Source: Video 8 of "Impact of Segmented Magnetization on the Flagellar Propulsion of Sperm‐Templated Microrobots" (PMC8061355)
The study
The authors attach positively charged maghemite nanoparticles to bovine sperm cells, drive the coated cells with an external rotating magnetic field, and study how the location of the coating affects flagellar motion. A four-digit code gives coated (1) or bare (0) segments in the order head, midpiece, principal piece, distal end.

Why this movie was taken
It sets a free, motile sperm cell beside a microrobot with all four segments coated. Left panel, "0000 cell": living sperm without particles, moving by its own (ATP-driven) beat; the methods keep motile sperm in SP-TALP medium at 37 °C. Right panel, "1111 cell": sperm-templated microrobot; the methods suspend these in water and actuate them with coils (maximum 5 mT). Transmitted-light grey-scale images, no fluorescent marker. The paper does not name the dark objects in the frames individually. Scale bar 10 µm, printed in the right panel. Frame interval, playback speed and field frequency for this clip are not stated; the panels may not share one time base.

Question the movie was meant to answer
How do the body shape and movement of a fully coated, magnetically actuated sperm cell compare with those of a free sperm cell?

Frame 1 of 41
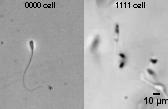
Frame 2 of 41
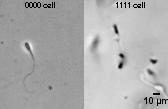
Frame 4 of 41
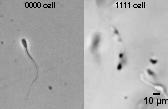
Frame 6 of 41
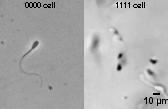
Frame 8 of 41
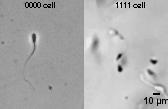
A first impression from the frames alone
Beat and edge-on flashes may repeat together every 26 frames: about three flashes per two beats. The notes treat the flashes as not locked to the beat because the gaps are four, four, four, four, then six frames. Pairing frames 26 apart suggests a longer joint pattern. Full flashes at 3, 7 and 11 recur at 29, 33 and 37, and the flash at 15 has a bright, label-hidden counterpart at 41. Broad-face postures also pair: 1/27, 2/28, 5/31, 9/35 and 13/39 each show similar head yaw and bend order. Pairs 13 frames apart (1/14, 8/21, 13/26) match in bends, but others (2/15, 6/19) differ in head state. By count, 26 frames hold about four beats and six flashes, a mean flash gap of about 4.3 frames, so the gap of six could be timing scatter around a 3:2 relation. If real, roll or rocking would be coupled to the beat in a ratio other than one flash per half-beat. Only one repeat is seen. The closeness of 26 to the coated cell's 27-frame cycle is a warning that a shared sampling effect should be excluded.

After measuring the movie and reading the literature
Sperm rolling may disguise the tail-beat rhythm
In one filmed bull sperm that nearly repeats its pose after 26 movie frames, the tail and head rhythms are best explained by about 7 tail beats mixed with about 3 body turns in a flat camera image, and nothing shows that the two rhythms are locked together.

A bull sperm swims up the frame while its flat head alternates between a dark broad face and a bright edge. The first reader suspected that tail shape and flashes repeat together every 26 frames, with three flashes per two beats. Everything here is one cell, 41 frames and one repeat.

The shape repeat is real in this clip. Tails traced in 41 of 41 frames correlate at 0.78 when 26 frames apart, against 0.55 at best for other lags; none of 200 shuffles passed 0.48. No frames are duplicated and the right panel repeats at 27. The head alone does not single out 26: its correlation is higher at 22 and 30. The flash list also misses edge-on-like frames 20, 23 and 24.

Two things are missing before a cause can be claimed: a 3D view of rolling and a second cell. Some tests also went against my reading. The simplest rolling model forecasts unseen frames worse than a plain beat in three of four splits; a four-line version wins three of four, and once picks a different roll rate. Tail spread varies mainly at the beat rate, not twice the roll rate as simple rolling predicts.

Even so, rolling is the best account, about 72%. The tail has two main rhythms, 0.155 and 0.383 cycles per frame. Their difference is the main head rhythm, 0.227, and their mean the second, 0.268. The tail-derived difference predicts head darkness in held-out blocks (R2 0.37), while the apparent beat does not (-0.15). The tail is straighter when the head is edge-on. Simulations show the match separates rolling from a plain beat. So 26 frames probably hold about seven beats and three turns, perhaps with beat-linked rocking on top.

Locking is not shown. Two unlocked rates near these give a repeat as good as observed in 5.7% of simulations and a strong one in 67%.

The source paper does not discuss this: Figs 3, 6, 7 and S1 and the text describe one live waveform. The principle is known. Gong and colleagues state that rolling adds frequencies to a projected beat (PMC8249298). Zaferani and colleagues time bovine rolls from head brightness but find them irregular (PMC8387022), and Babcock and colleagues warn that brightness can report abortive rolls (PMC4354980). What is left is a single-cell example: if the reading is right, a beat rate judged by eye in this clip would be about 40% too low.

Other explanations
(1) First reader: 4 beats, 6 flashes, 3:2 coupling: about 12%. For: 4 and 6 per 26 are the strongest apparent lines, and a single-line beat forecasts as well as or better than rolling in some splits. Against: 0.155 and 0.31 do not predict held-out head darkness; no account of the 10/26 tail line.
(2) Rocking or alternating half-rolls instead of steady turning: about 13%. For: head and tail-spread lines at the beat rate 7/26. Against: the main head line 5.9/26 is off the beat rate; unequal tail sidebands (about 0.6 v 0.35 rad) favour one sense (inference). A mixture of turning with beat-linked rocking is likely.
(3) Splice, loop or shared sampling artefact: about 3%. Against: no duplicates, smooth drift, different panel lags. Aliasing of the absolute rates stays open.
(4) Chance likeness of poses: rejected for shape (0 of 200 shuffles). Two free rates that happen to be nearly commensurate is the favoured reason for 26.
(5) True 7:3 locking, a special case of the best explanation: about 6%, untestable with one repeat; fb/fr 2.33-2.37 has 7:3 only at its edge.

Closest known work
Nearest: PMC8249298 (Gong 2021, passages opened): states that when sperm roll, a 2D projection contains frequencies due to rolling and may look non-periodic; human sperm roll 7.8 turns/s. Same principle; differs in species and 3D method.
PMC8387022 (Zaferani 2021, passages opened): bovine sperm in TALP, rolls timed from phase-contrast head brightness, reported irregular and discontinuous. Same species and signal; here the signal has a near-regular component in one cell.
PMC4354980 (Babcock 2014, passages opened): mouse; bright head with linear waveform, brightness at the beat frequency, and warns that abortive rolls make the optical signal an unreliable indicator of rolling. Same pairing; here the main head line is below the inferred beat. The warning applies to my reading.
PMC6199306 (Daloglu 2018, passages opened): bovine spin about 26-38 rad/s (4-6 Hz), dominant head-frame beat 24-26 Hz in two cells, mean beat cross-frequency about 12 Hz. Beat similar if my assumed time scale holds; spin-to-beat ratio lower than the 0.43 here, which counts mildly against me.
PMC11809349 (passages opened): simulations, spinning hides waveform symmetry in lab views. PMC10729817 (passages opened; no ratio found). PMC6023239 (abstract only).
Left as new: only that this 2D clip's head lines match the difference and mean of its tail lines, in one bull sperm.

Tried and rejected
Simple beat with harmonics: 60% of shape variance, cross-validated 0.38 with three harmonics, 0.49 with one. Two-line roll as a forecaster: worse than simple beat in 3 of 4 splits. Curvature as roll marker: rho -0.02. Tail-angle spread as proof of 2 x roll: its main line is 0.269, not 0.228. Flash times alone: equal phase locking at 6/26 and 7/26 (0.76 each), so they cannot choose. Summed brightness: 0.27 slightly above 0.228 (R2 0.31 v 0.27), opposite in order to head darkness. Half-movie fits: unstable. Locking by recurrence: not significant (5.7%). The last five frames were left out of head-intensity work because the label covers the head.

